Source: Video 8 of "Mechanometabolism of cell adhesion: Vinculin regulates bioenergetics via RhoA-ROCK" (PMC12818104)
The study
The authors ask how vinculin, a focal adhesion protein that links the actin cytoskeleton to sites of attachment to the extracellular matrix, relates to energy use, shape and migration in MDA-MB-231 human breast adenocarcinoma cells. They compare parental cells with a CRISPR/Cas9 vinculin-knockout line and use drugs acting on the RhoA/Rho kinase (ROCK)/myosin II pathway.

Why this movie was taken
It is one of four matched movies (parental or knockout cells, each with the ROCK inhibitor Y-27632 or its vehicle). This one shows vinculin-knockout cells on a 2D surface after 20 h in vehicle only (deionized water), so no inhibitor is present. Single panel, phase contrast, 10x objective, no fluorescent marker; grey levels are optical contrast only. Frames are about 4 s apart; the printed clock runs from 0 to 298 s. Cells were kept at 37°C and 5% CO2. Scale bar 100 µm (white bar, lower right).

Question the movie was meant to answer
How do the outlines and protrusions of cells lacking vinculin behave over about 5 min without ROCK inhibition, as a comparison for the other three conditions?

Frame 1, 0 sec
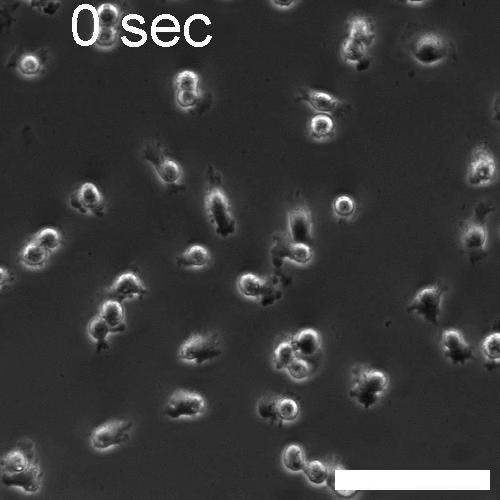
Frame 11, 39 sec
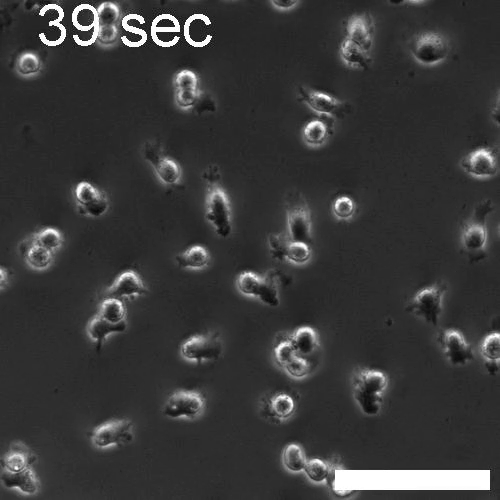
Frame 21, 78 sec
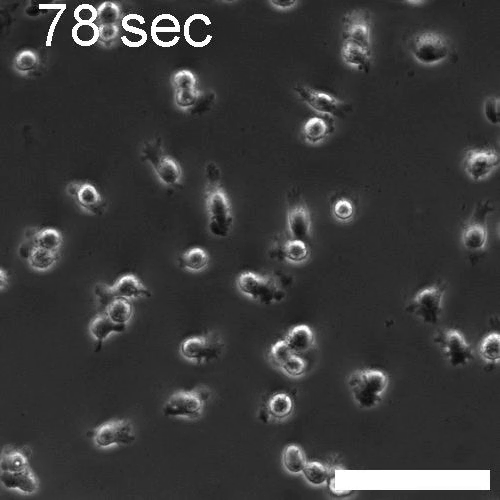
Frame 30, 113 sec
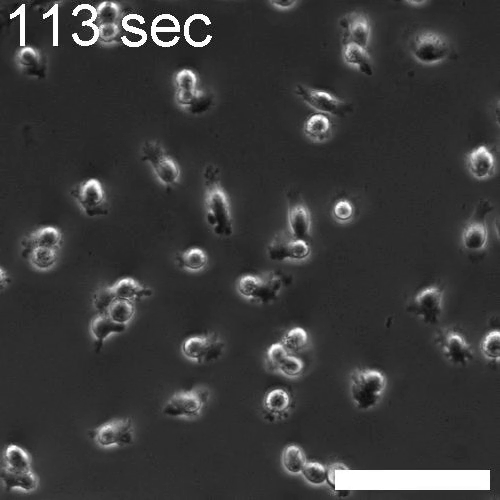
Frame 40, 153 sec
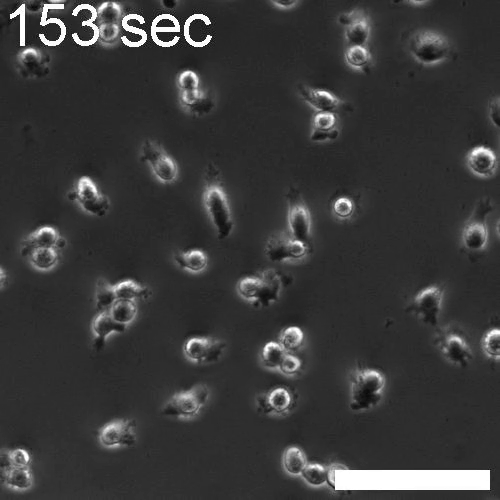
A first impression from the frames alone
A touching cell pair appears to turn its shared axis by more than a quarter turn in 5 min. Seen: the line joining the two bright bodies starts oblique, is near upright at about 110-153 s, tips to the other side at about 204-235 s and lies almost flat by 298 s, while the pair moves little. The notes do not describe this. Inference: the bodies may roll around each other because lobes push at a mobile contact over weak substrate attachment. Known: cell doublets can rotate coherently, usually over much longer times. The pair looks merged near 184-220 s, so an identity swap or a large lobe mistaken for a body is possible.

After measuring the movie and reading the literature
One touching cell pair turned about 100 degrees
In one of seven tracked groups of touching, blebbing breast cancer cells that lack vinculin, two round cells changed places around a nearly fixed midpoint by about a quarter turn in five minutes, but a test for linked movement of the two cells found none.

In 1 of 7 tracked groups of touching cells in this movie, two rounded, blebbing, vinculin-null cells changed their mutual axis by about a quarter turn in five minutes. A test for linked movement came out negative, and nuclear tracking, the decisive identity test, cannot be run on unlabelled phase contrast. The claim kept is therefore a single event, not a behaviour of knockout cells.

The turn itself is solid. Both bodies stay distinct throughout, including the interval where a merge was suspected. Forward tracking gives 110 degrees, backward 88, outline moments 103, and 60 jittered starts a median of 104 with range 84-122. 'More than' a quarter turn is thus likely, not certain, and the final axis is not flat. The bodies moved 11 and 9 micrometres in opposite directions, their midpoint 1.6. Background debris did not drift.

The cause is untested. If the cells pushed on or rolled around each other, their small displacements should be linked. They are not: correlations from +0.14 to -0.40 lie within the range for unrelated cells. I could not measure whether each cell spins, because phase shading stays fixed in space.

Could two restless cells do this by chance? Isolated cells alone gave simulated turns up to 78 degrees. Adding cells from other groups raised the maximum to 108 degrees, with 0.4% reaching 84 and 0.03% reaching 104; 5 of 317 track pairs matched or exceeded the relative displacement. Across seven groups, one such event is unusual but attainable, more so as this pair was picked by eye. The other six groups turned between -24 and +29 degrees, mixed in sense.

Other conditions say little. Inhibitor-treated knockout cells offered one pair, turning about 10 degrees; two rounded bodies in parental cells did not circle; inhibitor-treated parental cells had none. No role for vinculin or ROCK can be drawn.

The paper, in the passages read, reports blebbing and not pair rotation, and left interacting cells out of its migration analysis. Figures 3 and S3 show stills, single-cell outlines and counts, no pair angles. The nearest paper I opened follows hair-cell pairs turning at least 90 degrees in zebrafish; doublets of this cell line have been studied in channels. What remains new is one comparable turn in an unpatterned, blebbing tumour-cell pair. Interest is low unless it repeats.

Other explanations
(1) Independent wandering of two touching cells, about 0.5, now the leading account of cause. For: no velocity coupling, single tracks can give turns up to 108 deg in the wider null, and six other groups turn 1-29 deg. Against: turns this large are rare in the null, and the separation stays nearly constant. (2) Active pivoting or rolling at a shared contact, about 0.35. For: one-way turn, near-still midpoint. Against: coupling test negative, 1 of 7 groups. (3) One cell with two lobes, about 0.15. For: no nuclear marker. Against: both bodies persist for 5 min with their own blebs. Sister cells joined after division would also fit and are not excluded. (4) Drift, splicing, shading: drift and repeats excluded; fixed phase shading cannot move body centres but hides spin. (5) Shared handedness or bulk flow: four groups counter-clockwise, one clockwise, two near zero, too few to claim; isolated cells move in all directions.

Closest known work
Nearest opened: PMC10259515 (keyword passages). Sibling hair-cell pairs in zebrafish neuromasts turn at least 90 deg around their centre; it also reviews rotating pairs in culture and their conditions (confinement, persistent motility, cell-cell coupling). Same: two cells, near-fixed centre, one net direction. Different: epithelium, programmed event, coupled cells, no blebbing. What is left as new: one instance of a comparable turn in a blebbing, unpatterned tumour-cell pair, without shown coupling. Also opened: PMC7985374 (keyword passages), MDA-MB-231 doublets in microchannels, scored for speed and shape; no rotation passage found. Not opened, search openings only: PMC9943890 (T84 colonies rotating without confinement) and PMC4328143 (contractility-driven stable-bleb migration, single cells). No paper on pivoting blebbing vinculin-null pairs was found in ten searches.

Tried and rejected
Linked movement of the two bodies: tested, not found. Each body's own spin: polar correlation recovered synthetic 1, 3 and 6 deg rotations exactly, but gave 22-48 deg for the lower body and -6 to +57 deg for the upper one depending on track and lag; uninformative because shading is fixed in space. My first null, from isolated cells only, made the pair look outside the range; the wider null weakened that and replaces it. Common handedness dropped. A misplaced first crop was redone (then). Comparison with other conditions was limited by lack of rounded pairs.

